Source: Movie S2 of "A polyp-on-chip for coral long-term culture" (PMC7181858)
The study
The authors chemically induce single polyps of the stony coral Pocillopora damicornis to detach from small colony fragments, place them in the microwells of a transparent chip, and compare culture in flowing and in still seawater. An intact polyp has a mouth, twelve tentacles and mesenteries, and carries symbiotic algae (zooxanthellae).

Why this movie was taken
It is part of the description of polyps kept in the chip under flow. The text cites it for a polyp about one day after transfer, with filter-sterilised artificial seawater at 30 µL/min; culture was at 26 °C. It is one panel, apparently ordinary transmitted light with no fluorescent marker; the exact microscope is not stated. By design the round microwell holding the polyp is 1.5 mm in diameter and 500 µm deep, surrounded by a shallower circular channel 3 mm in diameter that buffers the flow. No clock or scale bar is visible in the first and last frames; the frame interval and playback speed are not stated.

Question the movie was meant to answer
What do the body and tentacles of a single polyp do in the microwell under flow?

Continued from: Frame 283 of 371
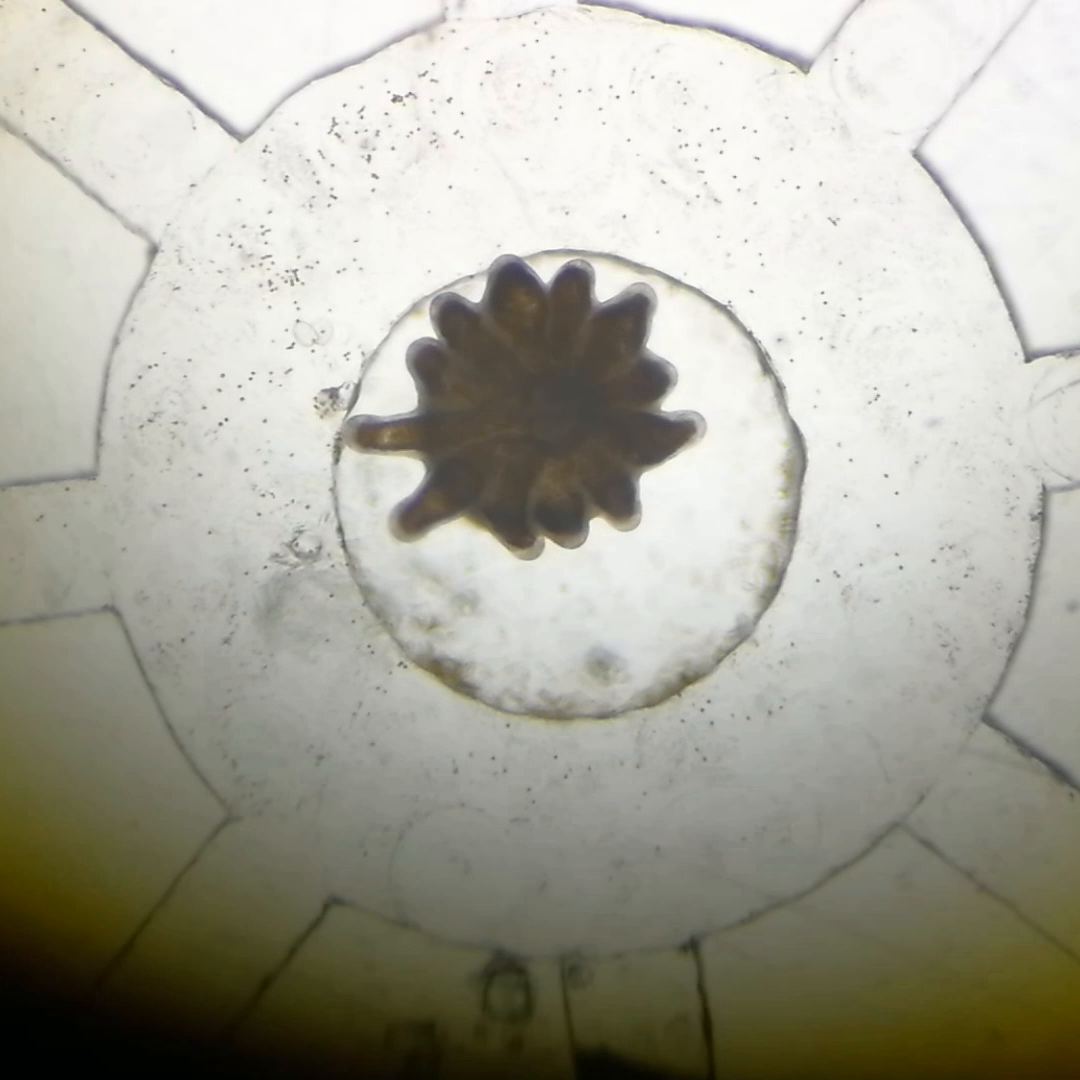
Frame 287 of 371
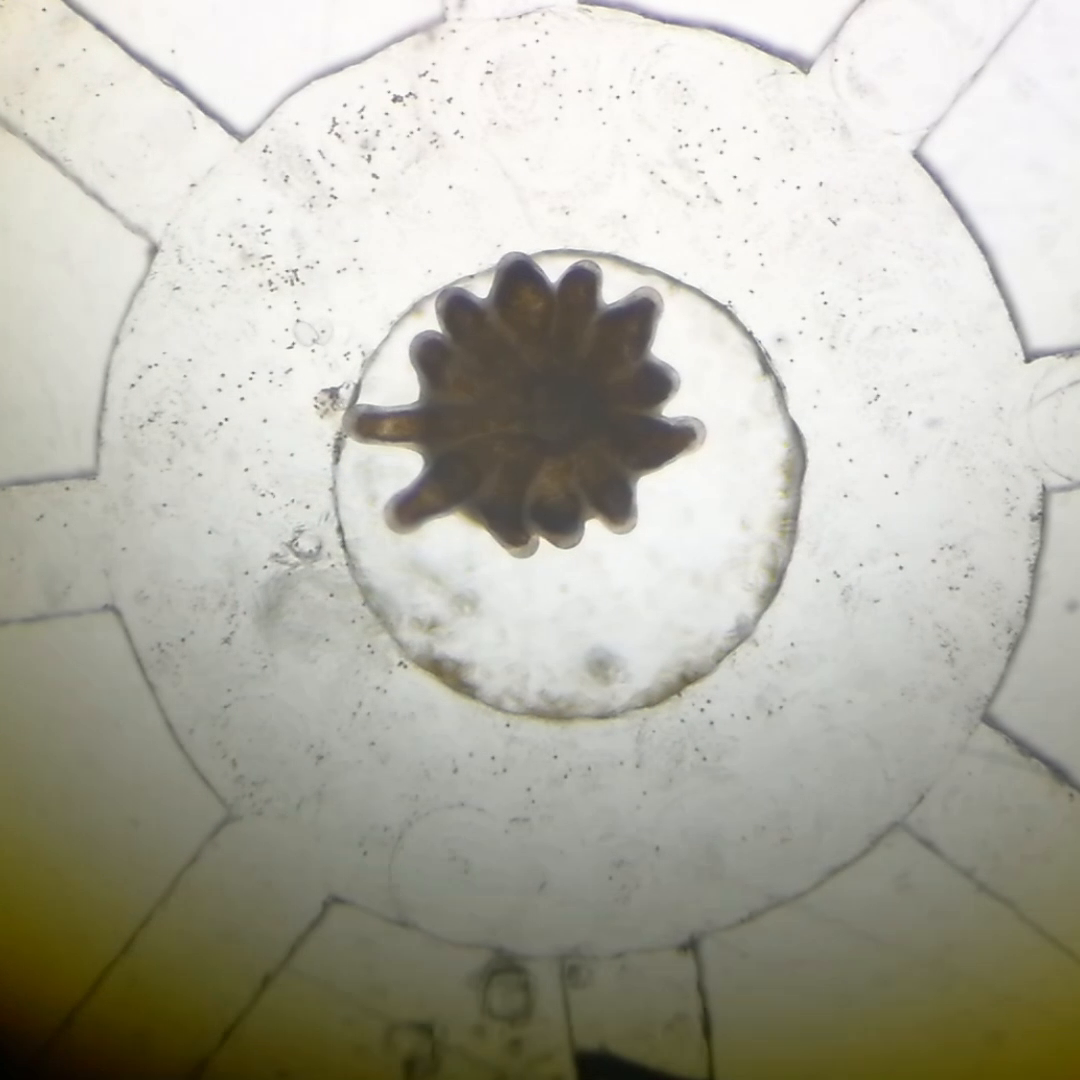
The polyp picks up speed again, turning about 3° clockwise as one body in 4 frames. That is roughly 0.7–0.8° per frame, near its pace before the last slowdown, though the estimate is loose over so short a span. The small recovery I suspected therefore looks real. The steps are gradual, and the tips opposite the long tentacles sweep through a similar angle, so the axis stays near the body centre.

This recovery weakens my guess that the slim long tentacle slowed the turn by reaching the wall: its tip still meets or overlaps the rim, yet slides about 35 µm along it while the body speeds up. Contact alone cannot set the pace. Mucus there may have loosened, or ciliary beating or perfusion may have strengthened.

Both long tentacles keep their lengths and separation and the short ones stay blunt, so the muscles still appear to hold posture without withdrawing from the wall.

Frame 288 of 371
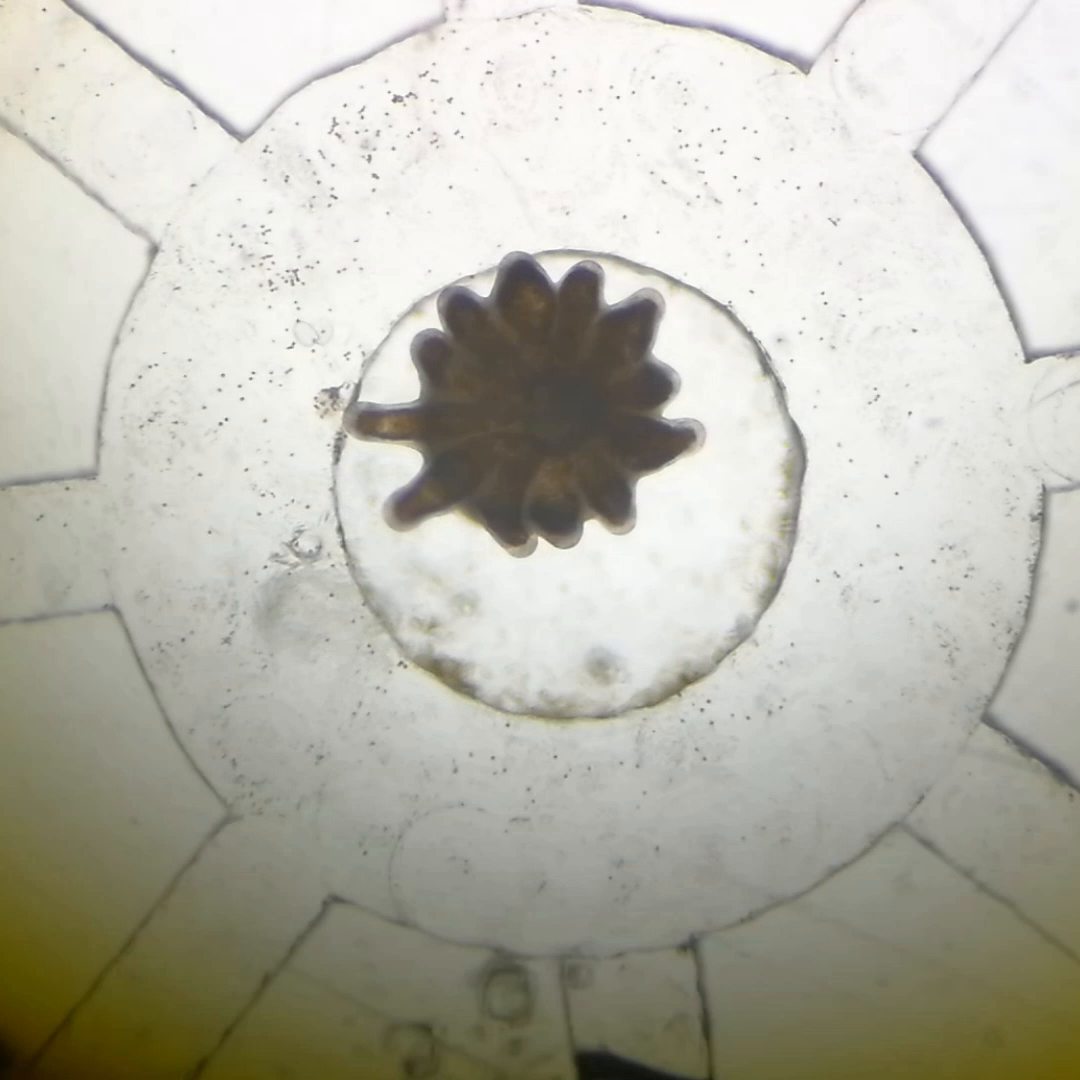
The polyp continues its clockwise turn over this single frame step, moving by roughly 0.5–1° with no visible change in posture. Tentacle tips on opposite sides shift by several micrometres in opposite directions, so this is rotation about the body centre rather than sideways drift. The step fits the recovered pace of about 0.7–0.8° per frame, but is too small to show further acceleration.

The slim long tentacle still meets or overlaps the well rim, and its tip moves along it with the rest of the body. It neither lags nor bends, so any mucus or friction there is not holding it. Both long tentacles keep their lengths and separation and the short ones stay blunt, so the longitudinal muscles show no twitch or withdrawal. The turn still looks like passive transport of the body, probably by cilia or perfusion, and this step cannot separate the two.

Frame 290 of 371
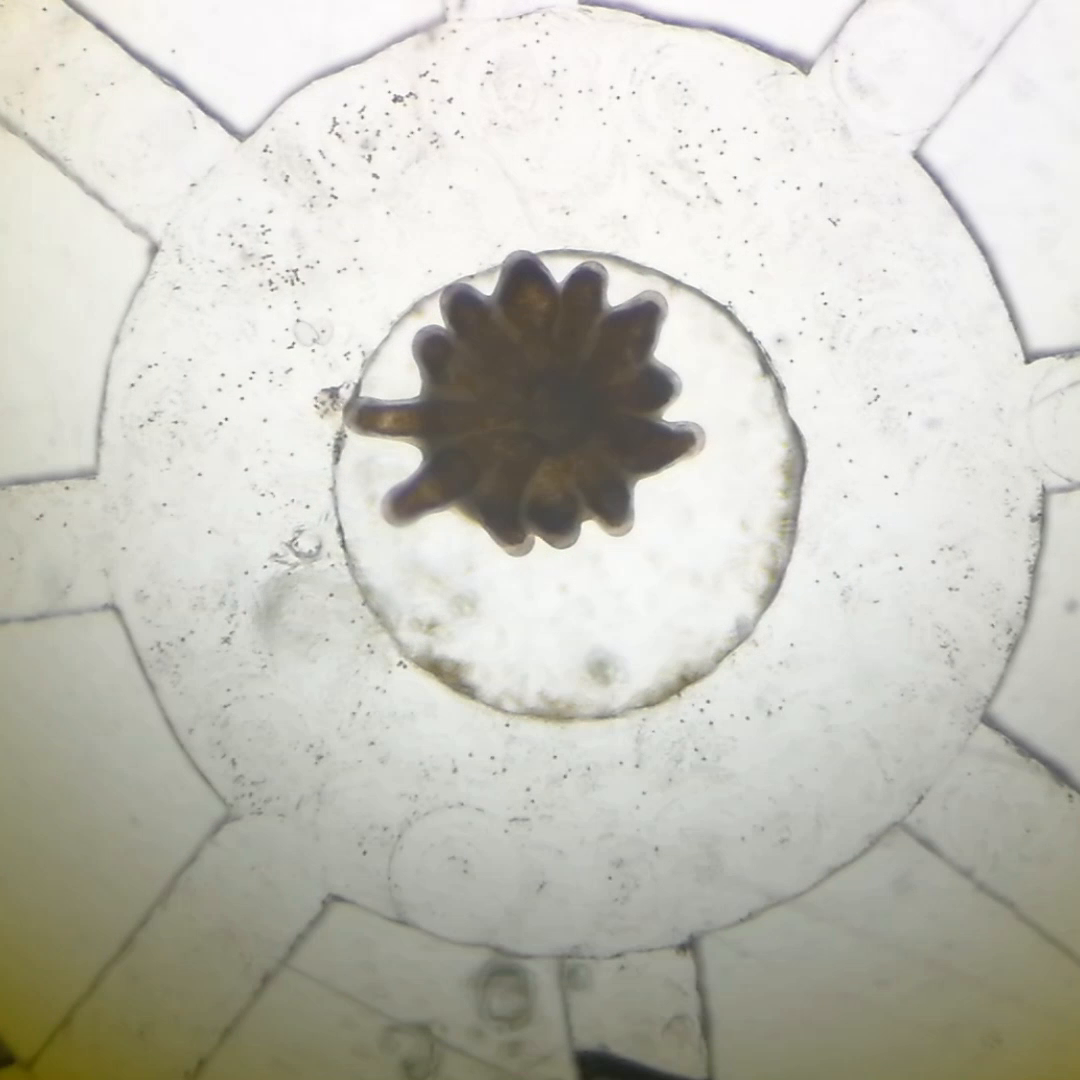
The polyp keeps turning clockwise as one body, by about 1.5° in two frames. At roughly 0.7° per frame it is simply holding its recently recovered pace. The tips of the two long tentacles and those across the body move about 10–20 µm in opposite directions, so the axis remains near the body centre.

The slim tentacle still meets or overlaps the well rim, yet its tip slides along it without bending or lagging. This again argues that contact there, if any, is slippery, perhaps lubricated by mucus, and resists less than the push from cilia or perfusion. Both long tentacles keep their lengths and separation, and the short ones stay blunt. The longitudinal muscles therefore show no response to the wall and no stroke powering the turn.

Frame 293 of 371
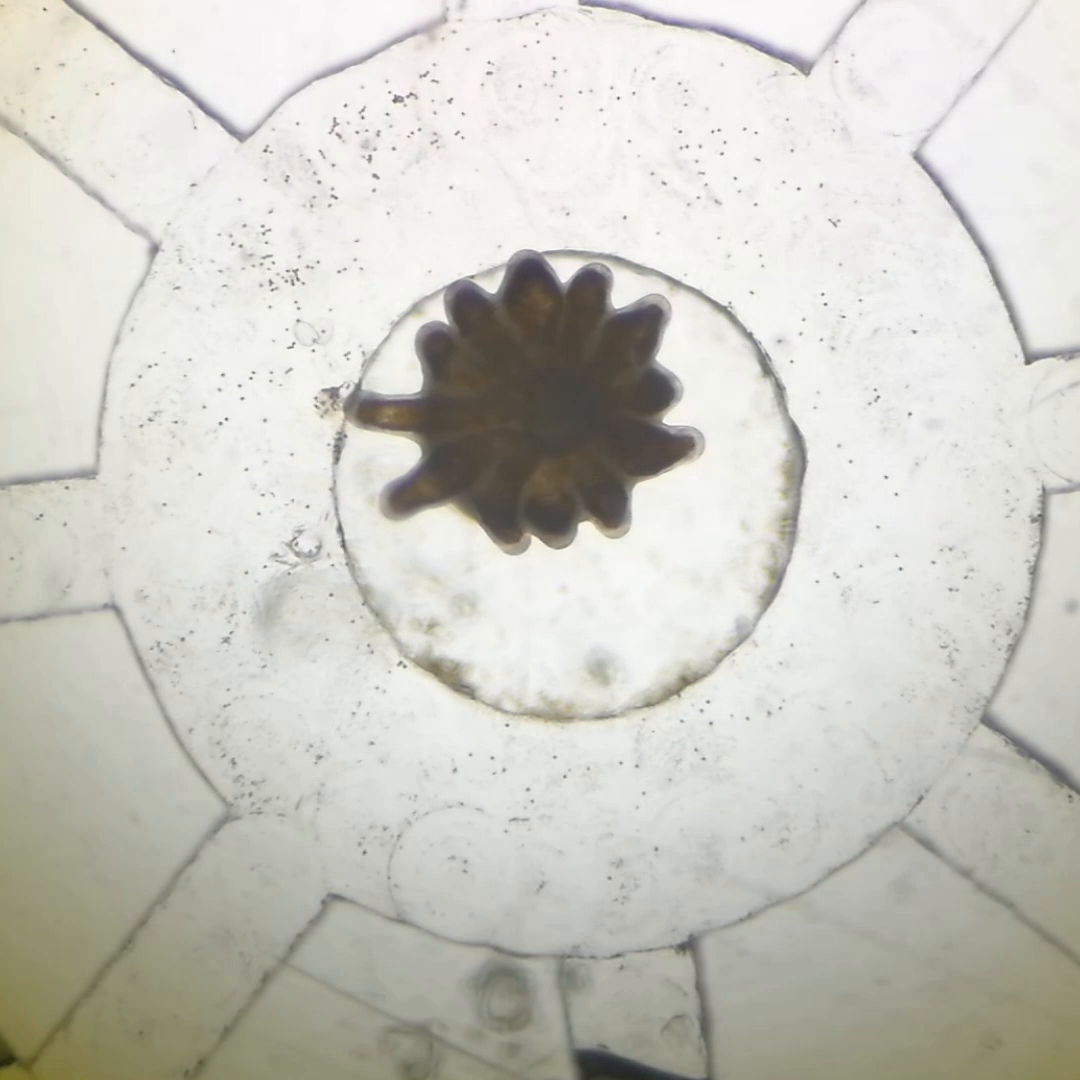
The polyp keeps turning clockwise as one body, by about 2° in three frames. At roughly 0.6° per frame it may be starting to ease from its recovered pace of about 0.7°, although the interval is too short to be sure. The long tentacles and the tips across the body shift in opposite directions, so the axis stays near the body centre.

The slim tentacle's tip, still meeting or overlapping the rim, slides some 20 µm and now lies right beside a small clump of material just outside the well. The tip neither lags nor bends there, and the clump is not visibly dragged along. There is thus no sign that stinging-cell threads or sticky mucus join the two, although they may lie at different depths.

Both long tentacles keep their lengths and separation, and the short ones stay blunt. The longitudinal muscles therefore show no withdrawal or capture movement, and cilia or perfusion remain the likely drive.

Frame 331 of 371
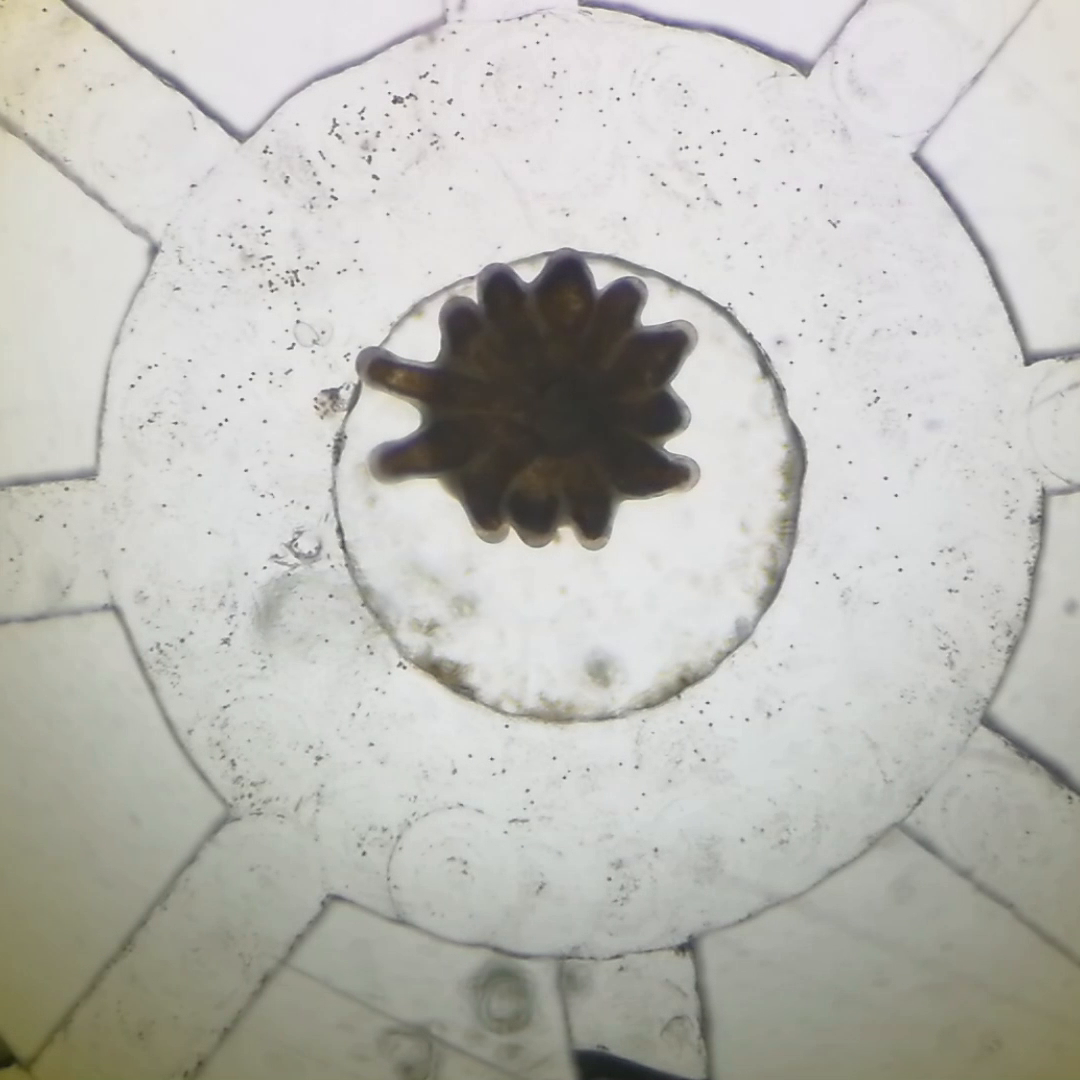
The polyp is still being carried clockwise as one body, but at half its recent pace and in fits. It turns about 13° in 38 frames: roughly 0.55° per frame at first, down to about 0.25°, a brief rise to nearly 0.5°, then about 0.2° for the last ten frames. Its centre also drifts about 30 µm away from the wall beside the slim long tentacle. That could be the wall deflecting the tentacle, or simply a shift in the push from cilia or perfusion.

The slim tentacle's tip travels about 150 µm past the clump, which stays behind, so stinging threads or mucus did not bind them firmly, if they touched at all. The tip also crosses the rim, ending some 40 µm beyond it, still rounded and straight. It therefore probably lies above the ledge, in the shallower surrounding channel, where its overlap with the rim need not mean contact or drag. A short tip projects slightly past the rim too. Brushing the ledge could explain the slow phases, but a weaker push would too.

Both long tentacles keep their lengths and their 32–33° separation, and the short ones stay blunt. The muscles again appear to hold posture without strokes or withdrawal. The darker tissue is more likely an exposure change, since the outline does not shrink.

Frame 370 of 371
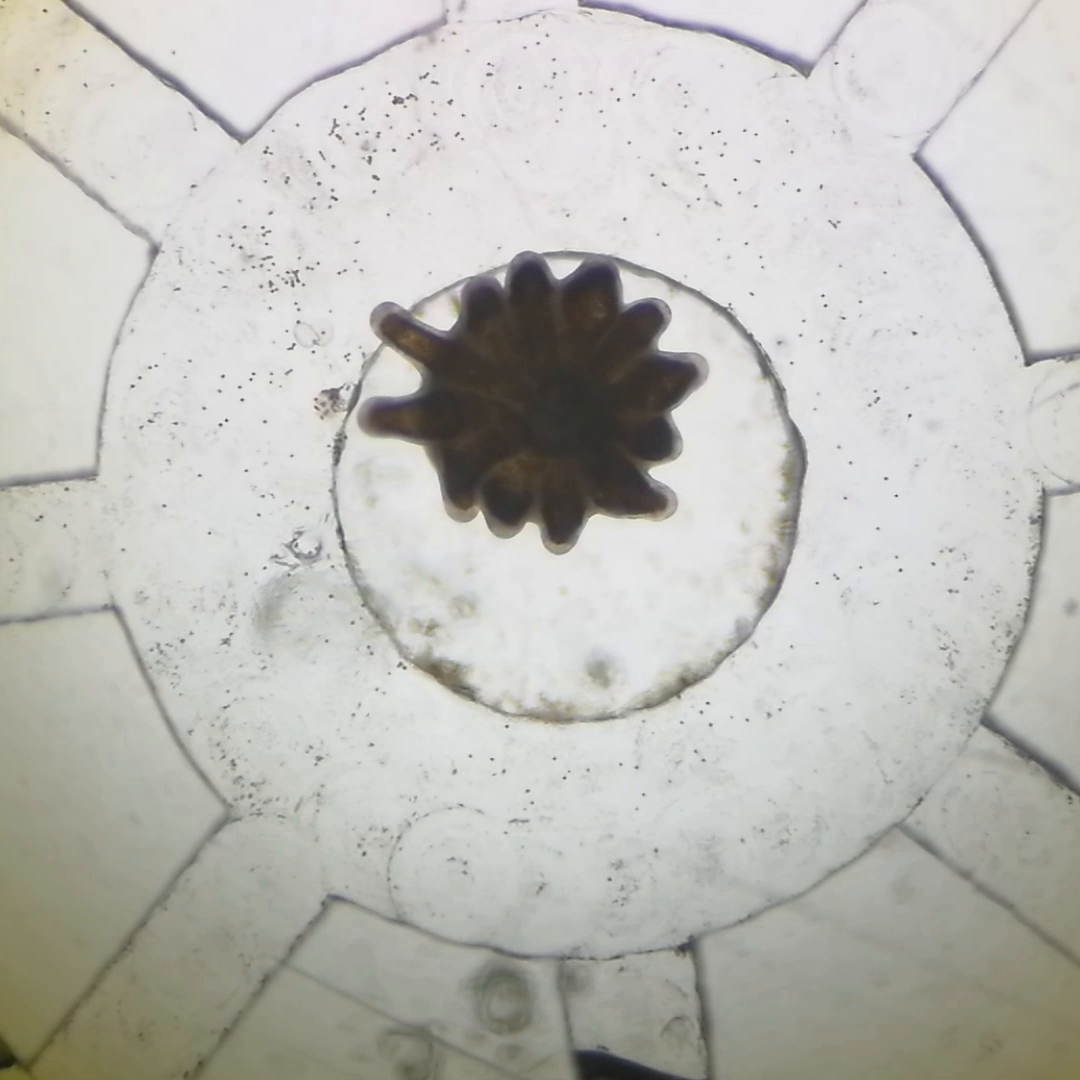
The polyp keeps turning clockwise as one body, by about 14° in 39 frames. It goes slowly at first (roughly 0.2–0.25° per frame), rises to about 0.5° mid-interval, then eases to around 0.3°, so its pace still varies without a stroke or visible release.

The slim long tentacle now projects some 80–90 µm past the well rim, about twice as far as before, without bending or shortening. That strengthens the reading that its tip lies above the ledge, in the shallower surrounding channel, although it could brush the surface there.

Across the movie, the polyp has turned roughly 165° while unanchored. Both long tentacles keep their lengths and 32–33° separation here, and the short ones stay blunt. From the first frame to now each tentacle's reach has changed by no more than about 5%, little enough for tilt to explain, so the muscles appear to hold a partly expanded posture while cilia or perfusion carries the animal round. The movie cannot tell which. In flow chambers, detached polyps of this species have been seen to keep moving by ciliary action (PMC9723675), which makes cilia a strong candidate. The unknown frame interval leaves the true speed open.

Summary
A coral polyp is a water-filled, muscular tube: muscle working against enclosed seawater sets tentacle length, and algae in the gastrodermis give the tissue its darkness. This one stayed partly expanded, with two neighbouring tentacles long and the other ten short. The unanchored animal turned about 165° clockwise by frame 370. Until frame 64 it swung slowly, about 0.15° per frame, around one edge, probably through a weak temporary contact between a tentacle tip and the wall. It then came free and turned fastest of all, 0.8–1.1° per frame from about frame 76 to 111, roughly about its own centre. Its pace afterwards rose and fell repeatedly without stopping: about 0.3° around frames 125–155, under 0.2° around 201–215, up to 0.8–1° around 236–250, then mostly 0.2–0.7°. Tentacle order was kept and no strokes accompanied these changes, so cilia or perfusion probably supplied the drive. Each tentacle's reach from the body centre changed by no more than about 5%, and the long ones kept their widths. The frame interval is unknown, so these are not real times.

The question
Partly answered. Under flow, the body turns slowly in one direction as a unit, staying toward one side of the well, while the tentacles hold their lengths and positions. Frames 1, 129, 216, 287 and 370 show this: the two long tentacles are carried from one side of the well round to the opposite side. The angle between them narrows by only 3–5°, mostly as the animal comes free of its pivot. Several short tips, and later the slim long one, project past the rim without bending, probably over the ledge. I saw no clear extension, withdrawal, feeding or whole-body contraction. The movie cannot show whether flow causes the turning, because flow is invisible, no drifting particles reveal it, and this panel has no still-water comparison. It also cannot give true speed, or rule out slow movements hidden by tilt.

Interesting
First, the turn is always clockwise, but its pace varies. Consistent ciliary beating or asymmetric flow could explain the direction; changing drag or drive could explain the pace. In another flow chamber, detached polyps of this species moved continually by ciliary action (PMC9723675), so cilia are a strong candidate here. The pattern is clear, its cause is not. Stop and reverse the flow, track beads, and image the cilia.

Second, the same two neighbouring tentacles remain longest. This could reflect persistent local muscle tone, injury during detachment, or a built-in body axis. I am fairly sure of the asymmetry, though tilt affects apparent length, and unsure of its meaning. Follow marked polyps in side view and map the long tentacles onto the mesenteries by histology.

Third, the polyp stays off-centre yet does not anchor, so firm basal attachment is unlikely during this clip, about a day after transfer. In an earlier study, detached polyps in glass-bottomed wells first attached within 12 hours and flattened their bases over 24–48 hours (PMC4785229). This one may not be ready to settle, or flow may hold it there while preventing adhesion. I am confident it moves, but not why. Compare flow rates and directions and coated well floors over several days, imaging the base for adhesion and new skeleton.

